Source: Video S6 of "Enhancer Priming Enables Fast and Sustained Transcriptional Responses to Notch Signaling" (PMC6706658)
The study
The authors film nascent transcription in living Drosophila embryos to ask how Notch-responsive enhancers read the Notch intracellular domain (NICD).

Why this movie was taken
The embryo carries two copies of an MS2 reporter driven by the m5/m8 enhancer with the eve promoter, plus a transgene (eve2-NICD) designed to make extra NICD in a stripe orthogonal to the mesectoderm. MCP-GFP binds the MS2 loops in new RNA, so a bright nuclear spot marks an actively transcribing reporter; His2Av-RFP marks nuclei. Left panel: MCP-GFP in grey. Right panel: MCP-GFP green, His2Av-RFP blue. The thin strip along the top is not explained (possibly a side view). Maximum projection of 29 planes 1 µm apart, 0.36 µm per pixel, stated 15 s per frame (file frames average about 10 s of clock, so some may be repeated). Anterior left, imaged from the ventral side. Clock h:min:s, nuclear cycle 14, -0:00:15 to 1:14:30.

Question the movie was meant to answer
Where and when do MCP-GFP spots appear, how many per nucleus, and how do they change over time?

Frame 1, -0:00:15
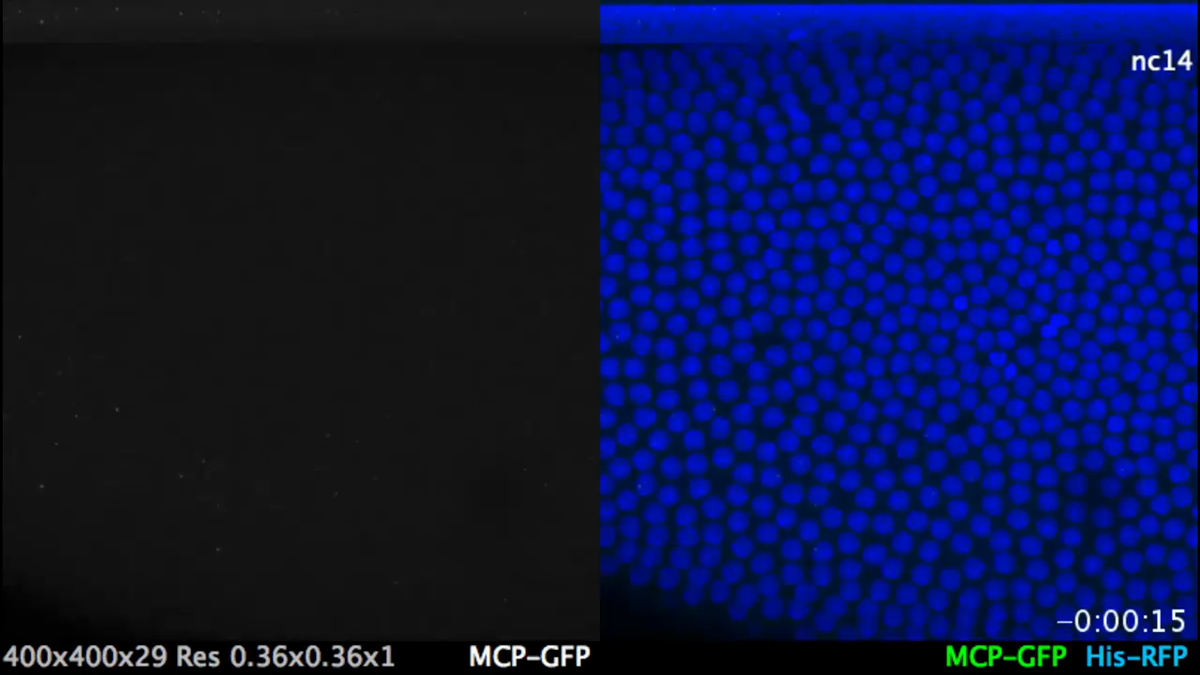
The Drosophila embryo here is a syncytium: a single layer of nuclei sharing cytoplasm beneath the ventral surface, about to be partitioned into cells during cycle 14. From other work, Delta signalling associated with the mesoderm activates Notch in the mesectoderm, a single row of cells along each mesoderm edge. Cleaved NICD enters the nucleus and joins Su(H) and Mastermind on enhancers such as m5/m8, where Twist and Dorsal also act; Snail blocks these genes in the mesoderm. The eve2-NICD transgene should supply NICD without ligand in a stripe across this axis, testing whether extra NICD changes which nuclei respond, when, or how strongly. With two reporter copies, a nucleus could show up to two MCP-GFP spots, though paired alleles may merge.

The nuclei have evidently just emerged from division 13: His2Av-RFP fills rounded, well-spaced nuclei rather than mitotic chromosomes. A few smaller, brighter ones probably hold chromatin that is still compact, through delayed decondensation or damage. Reporter transcription is essentially off, with no mesectodermal rows or crosswise stripe. The sparse, faint MCP-GFP specks are scattered without pattern and could be protein aggregates or isolated nascent transcripts; persistence within nuclei would help distinguish these.

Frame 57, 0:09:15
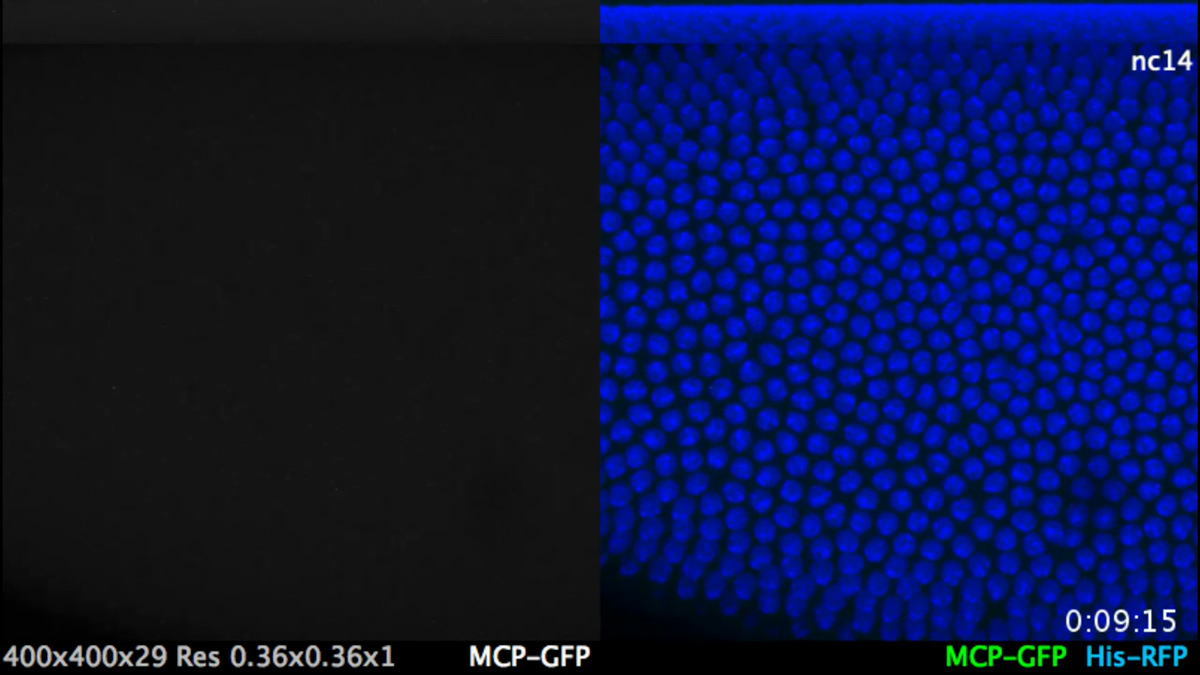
The m5/m8 reporter stays silent through the first nine minutes of cycle 14. No MCP-GFP spots mark the mesectoderm rows or a crosswise stripe, and the early scattered specks fall from about 18 to almost none. Several hold their places for 3–5 minutes before fading, so they are not just flicker, but with no pattern they fit MCP-GFP aggregates or leftover transcripts better than an enhancer response. In other work, m5/m8 first fires about 30 min into cycle 14, and NICD made from the start of the cycle makes it fire earlier, so the enhancer is competent but lacks NICD [PMC8543148]. Dorsal and Twist are probably already in ventral nuclei here, so the likely missing input is NICD, endogenous or from eve2-NICD.

The nuclei, meanwhile, reorganise their chromatin. His2Av-RFP goes from nearly uniform to patchy, with brighter foci clear from about 4–6 minutes. These are probably heterochromatin clustering into chromocentres, as known from other cycle 14 embryos.

The few compact, bright nuclei fade over 3–8 minutes, leaving dim, irregular patches. This fits damaged nuclei sinking toward the yolk (nuclear fallout) better than delayed decondensation, though depth is not resolved here. Their neighbours keep roughly the same arrangement.

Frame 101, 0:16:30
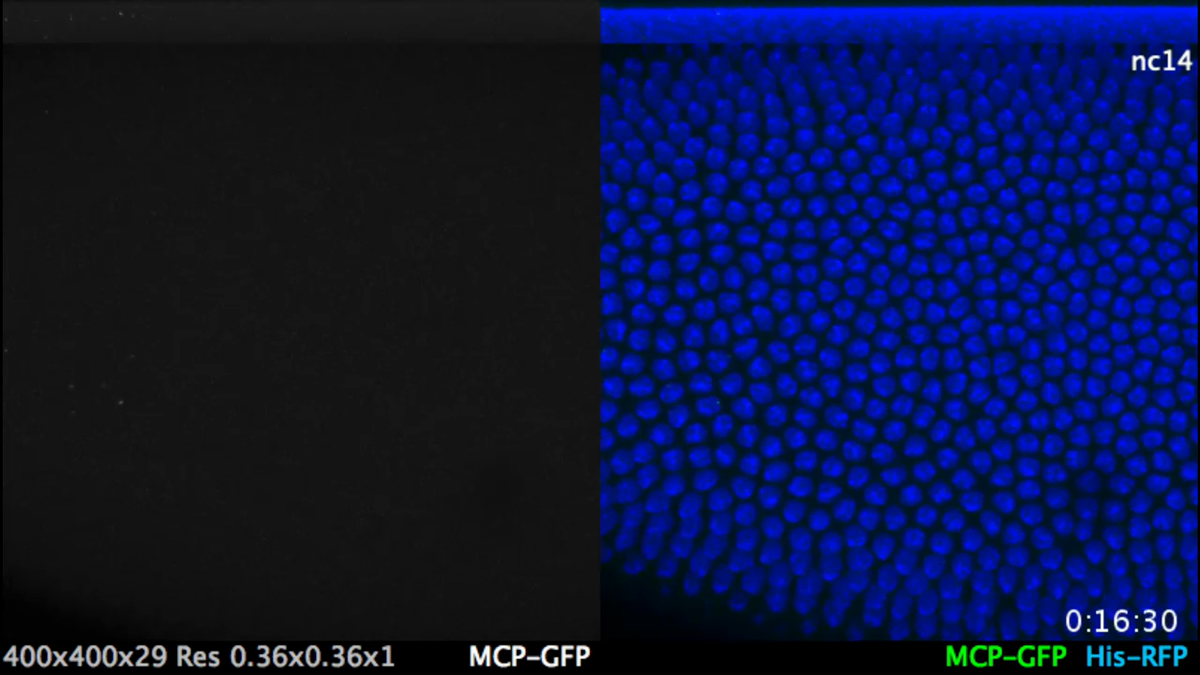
A few m5/m8 reporter copies are probably starting to fire, but most nuclei remain silent. Through about 12 minutes almost no MCP-GFP spots appear; isolated ones then come and go, and by 16:30 a handful of bright points lie toward the anterior part of the field. Several have already held their places at His2Av-RFP nuclei for one to two minutes, as transcription sites would, although the nuclei have barely moved, so a stuck aggregate is not yet excluded. None clearly forms a pair, so one versus two active alleles cannot be judged.

This onset is early: without added NICD, m5/m8 normally starts near 30 minutes [PMC8543148]. Together with the anterior bias it would suit early NICD from eve2-NICD, but the points are too few and scattered to make a stripe, and no mesectodermal row is visible. NICD may be nearing the level needed in only a few nuclei, whose promoters then fire by chance.

The nuclei keep their spacing and bright chromatin foci, with no sign of division or tissue movement, so the embryo is still in the long cycle 14 interphase, when cellularisation normally proceeds.

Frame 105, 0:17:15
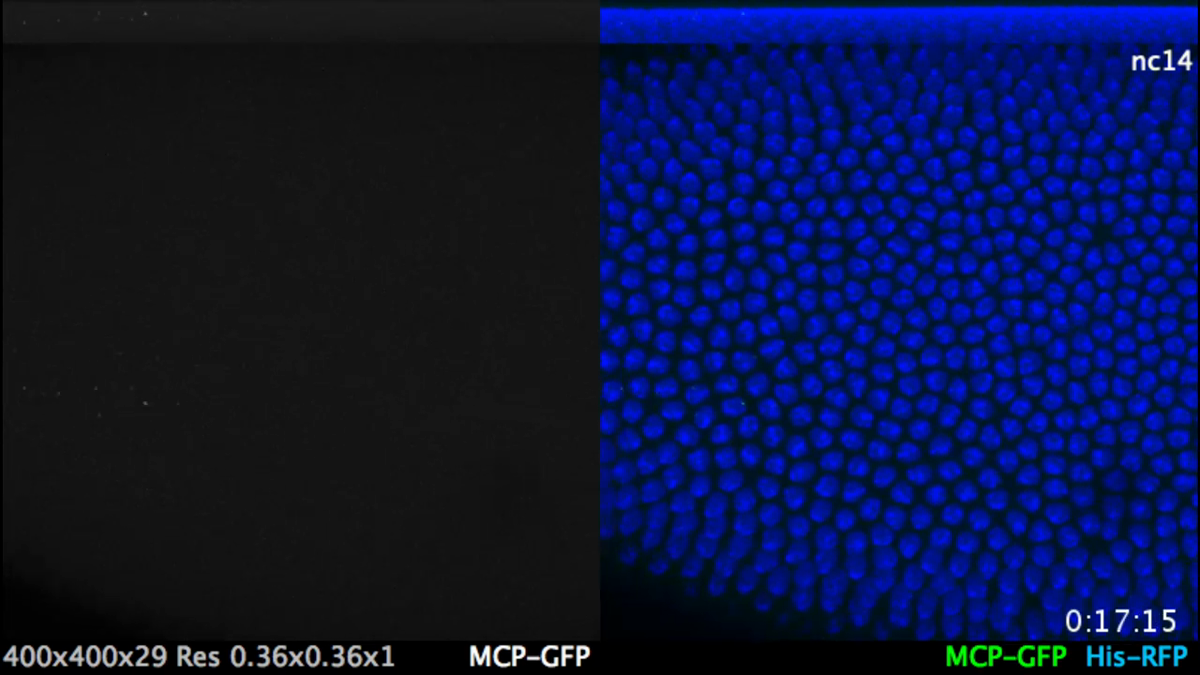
The m5/m8 reporter has probably now begun transcribing in a few anterior nuclei. The brightest MCP-GFP spot stays at the edge of the same nucleus for the full 45 s and brightens, and several fainter spots from 16:30 also hold their places among the nuclei. Spots that move with their nuclei fit RNA being made at a fixed gene better than drifting aggregates, which strengthens the case left open earlier.

A few new faint spots join them, several in a loose line running head to tail. That suggests the start of one mesectodermal row, where Notch is activated by its ligand, though a few spots lie off the line. Their shared anterior location could reflect added eve2-NICD, but no crosswise stripe separates these inputs. No nucleus clearly shows two spots.

The nuclear layer shifts about 6 µm posteriorly without exchanging neighbours, so the nuclei are being carried together, by cytoplasmic or yolk flow or by movement of the whole embryo.

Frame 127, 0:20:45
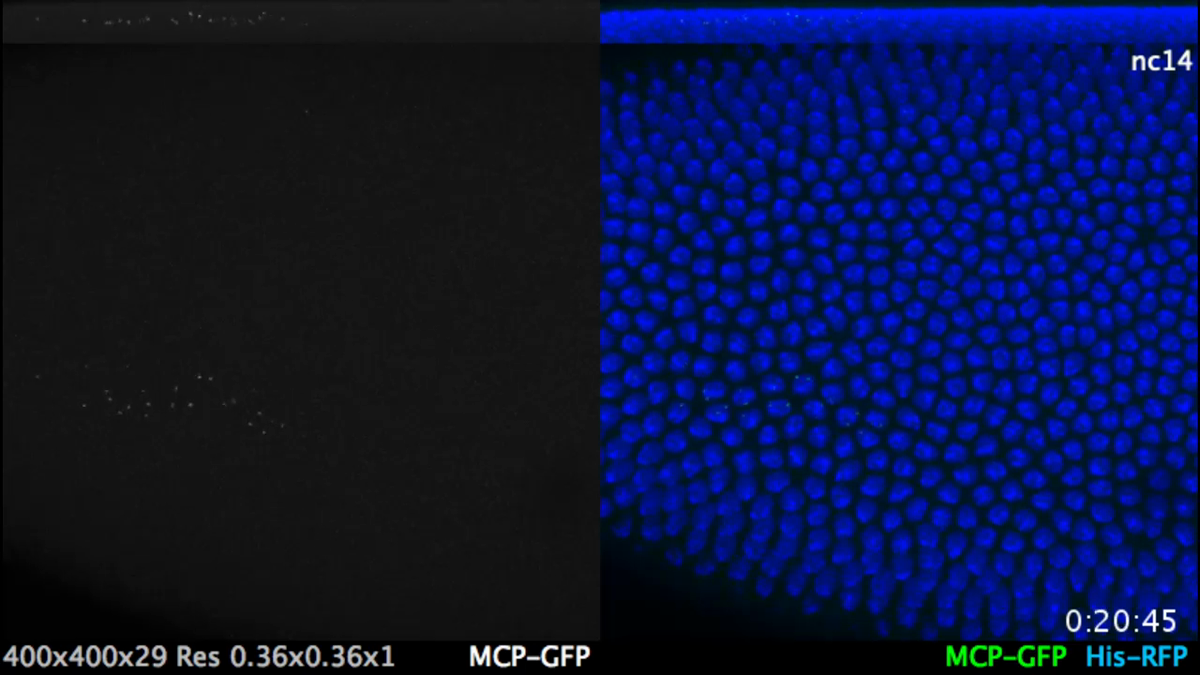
The m5/m8 reporter is now clearly being transcribed in a small anterior group of nuclei. MCP-GFP spots rise from a handful to about two dozen, ordered into a ragged band running head to tail, one to two nuclei wide. The band gains a few nuclei posteriorly, after allowing for a further bulk drift of about 11 µm, mostly before 0:19. This fits part of one mesectodermal row switching on as NICD crosses a threshold.

About a third of the active nuclei carry two separated spots, suggesting both reporter copies are firing; the others show one, so alleles probably start independently.

The group stops short at both ends rather than grading off along the whole row, and it fires well before the 30 minutes at which m5/m8 starts on ligand-driven Notch alone [PMC8543148]. That favours eve2-NICD advancing onset locally over a head-to-tail gradient in endogenous Notch activity. A lone faint spot lies far dorsolateral of the band, near its posterior end, in presumed ectoderm; it could herald the crosswise stripe but is too isolated to establish it. The nuclei ventral to the band, presumed mesoderm, stay silent, which fits Snail repression.

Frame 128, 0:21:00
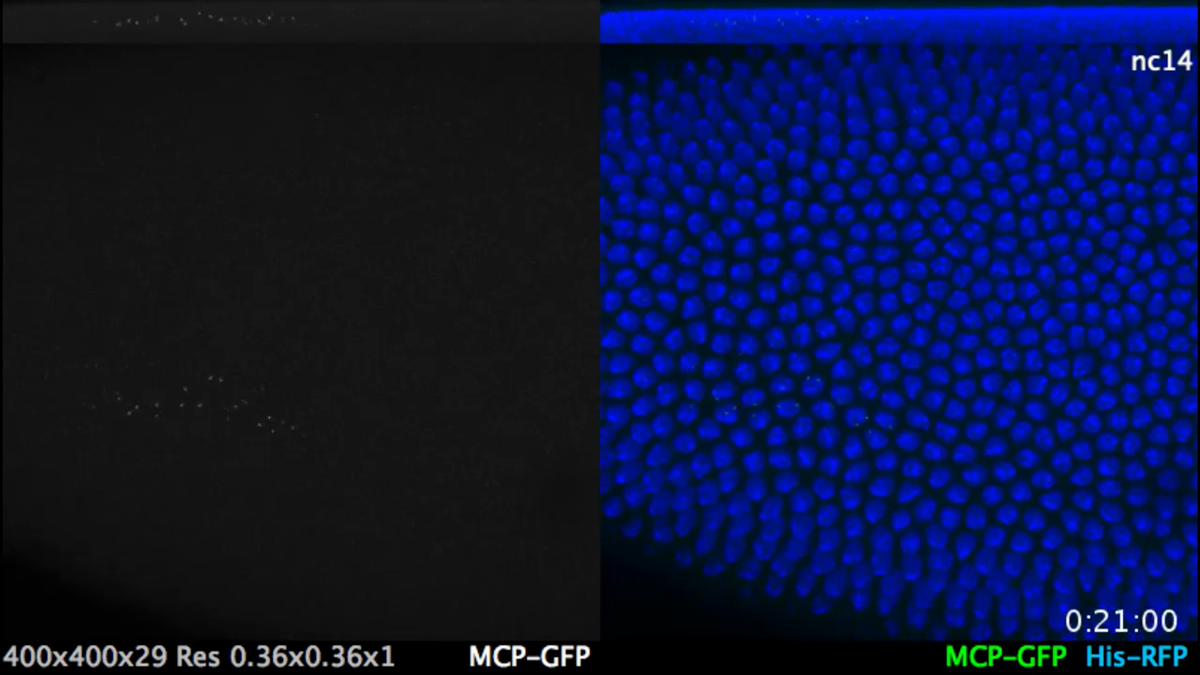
Transcription of the m5/m8 reporter continues in the same anterior nuclei, with no clear recruitment over these 15 s. Most MCP-GFP spots persist and move with their His2Av-RFP nuclei, including a closely spaced pair near the middle of the band, as expected for RNA growing on fixed gene copies. A few weaker spots dim, among them the most anterior one. That could be a pause in polymerase loading at individual alleles, but one interval cannot separate bursting from detection flicker.

The nuclear layer slides about 2.5 µm posteriorly, faster than its recent average drift, with the same neighbours and nearly equal displacement throughout. This suggests bulk movement of the layer or embryo, so the band's posterior shift here is transport, not spreading activation.

The lone dorsolateral spot is now barely detectable, so activity there is at best intermittent and no crosswise stripe is established.

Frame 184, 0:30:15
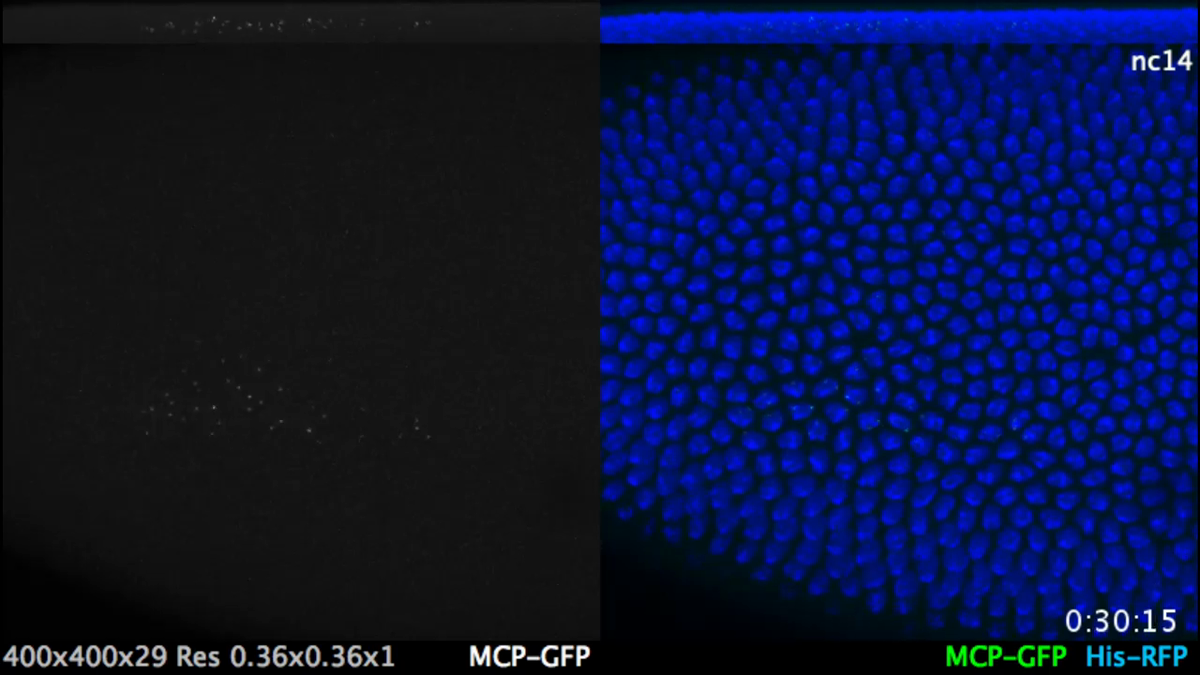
The m5/m8 reporter recruits more nuclei over these nine minutes, and the active domain grows in two directions. The anterior group spreads a few nuclei dorsolaterally, away from the presumed mesoderm, making a patch wider than the single row expected from ligand-activated Notch. These are presumed neuroectoderm nuclei, where Snail is absent and Dorsal is still present, so NICD from eve2-NICD could bring them over threshold without any ligand. Beyond the patch, faint spots come and go farther dorsolaterally at about the same head-to-tail level, a loose line that is the first sign of a crosswise stripe. The nuclei ventral to the row remain silent, as Snail repression predicts.

Farther posteriorly, a small group fires from about 0:27–0:30 roughly in line with the band, after a sparse gap. The layer drifts only 1–2 µm, so this is new activation. It comes near the time when m5/m8 normally starts [PMC8543148], so endogenous NICD may now be accumulating there.

One mid-band nucleus keeps two separated spots at nearly every look, so both alleles probably sustain transcription, while weaker neighbours fluctuate.

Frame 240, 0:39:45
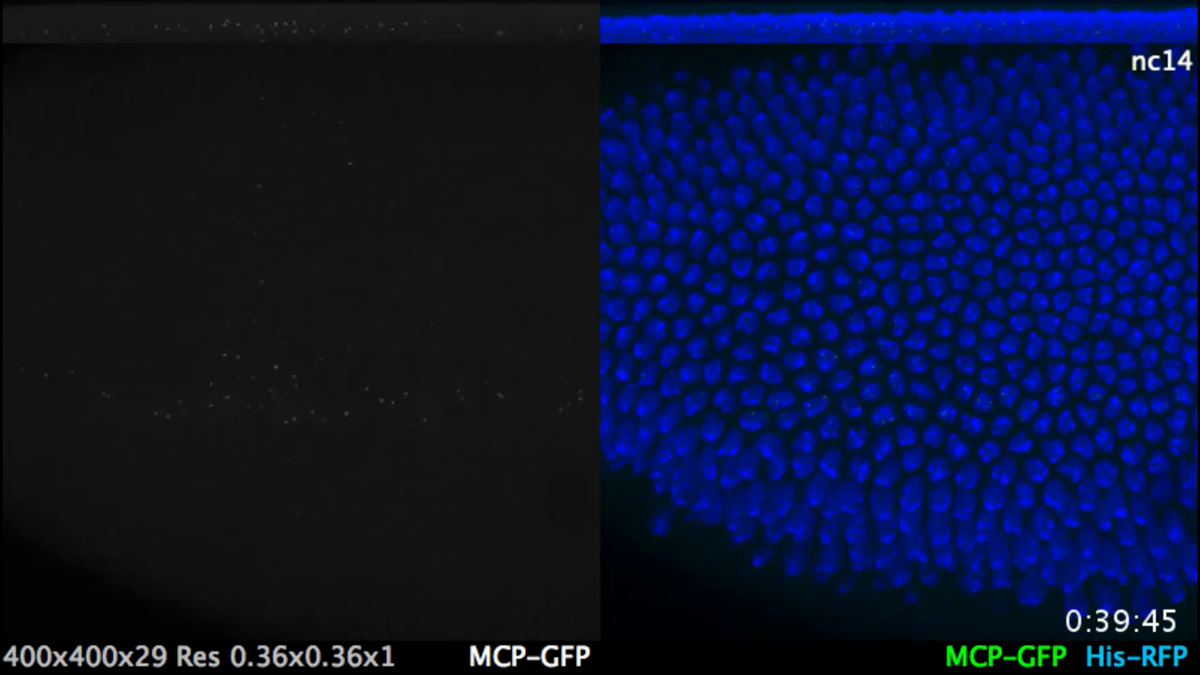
The m5/m8 reporter now shows two patterns of activity. MCP-GFP spots form a sparse row running head to tail across the field: from about 33–35 minutes nuclei join both ahead of the early group and at the posterior end, while the tissue drifts only 2–4 µm. This is the single mesectodermal row, and its late filling on both sides of the early group fits ligand-dependent NICD crossing threshold about when it does without added NICD, by 35–40 minutes [PMC8543148]. The early group was therefore probably advanced by eve2-NICD.

By 38–40 minutes, the loose dorsolateral spots make a thin, broken line, about one nucleus wide, running from the patch across the presumed neuroectoderm toward dorsal ectoderm. This is good evidence of an eve2-NICD stripe, with the patch where it meets the row. Its thinning away from the row suggests that NICD alone drives m5/m8 poorly where Dorsal and Twist are low. A single spot on the ventral side of the row, at the same level, is all that appears in presumed mesoderm, as expected under Snail.

About a fifth of active nuclei show two spots. Nuclei ventral to the row look longer and the ventral margin withdraws, probably as mesoderm cells lengthen or tilt before invaginating; no open furrow is visible.

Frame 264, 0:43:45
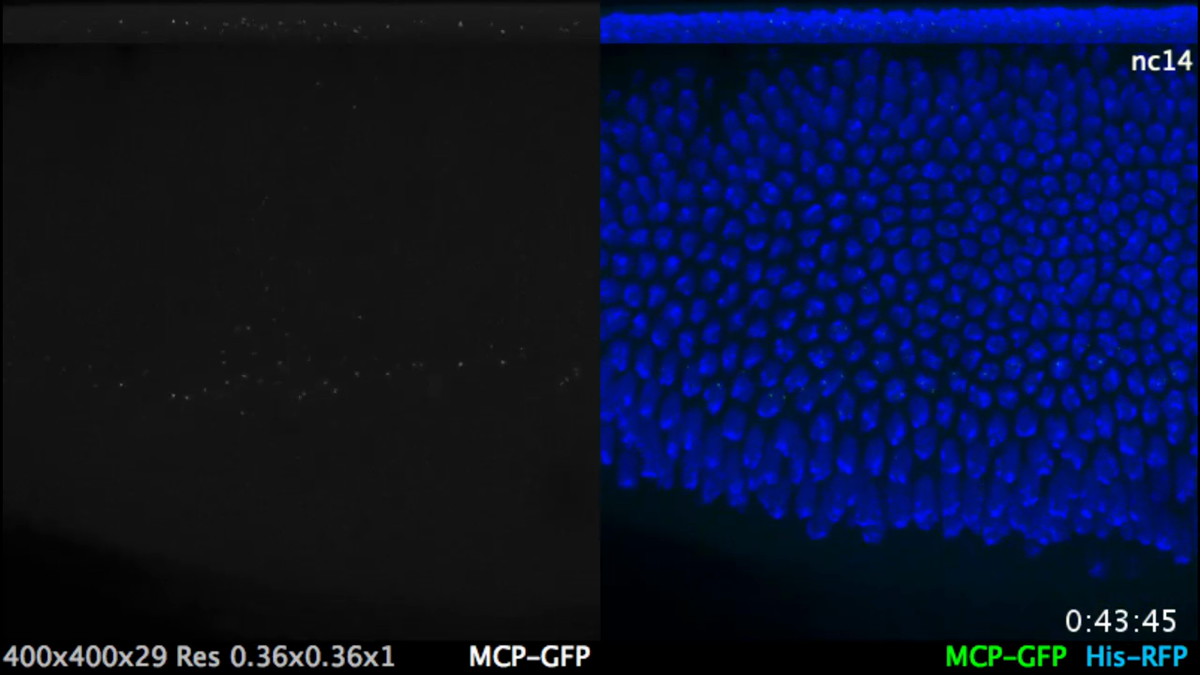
The m5/m8 reporter consolidates into one mesectodermal row. MCP-GFP spots now form a more regular line about one nucleus wide, least gappy posteriorly, where it was sparse. Endogenous NICD is probably above threshold in more of the row, although individual spots still wax and wane and about two-thirds of active nuclei show only one of two possible spots.

The patch persists on the dorsolateral side of the row, two to three nuclei wide, while the line beyond it keeps only a few faint spots. The eve2-NICD response is thus firmer in ventral neuroectoderm than farther dorsally, perhaps because Dorsal and Twist fall off. Two spots last one to two minutes in presumed mesoderm, one of them level with the patch, so Snail repression appears strong but perhaps not absolute.

The row moves roughly 2–7 µm dorsally, more posteriorly, and the dorsolateral nuclei move about as far, so the embryo is probably rolling. Rolling is not the whole story: the ventral nuclei become strikingly elongated and those nearest the midline leave the imaged depth, opening a nucleus-free strip. This is probably the ventral furrow starting, as midventral cells constrict and sink while their neighbours elongate [PMC4846315].

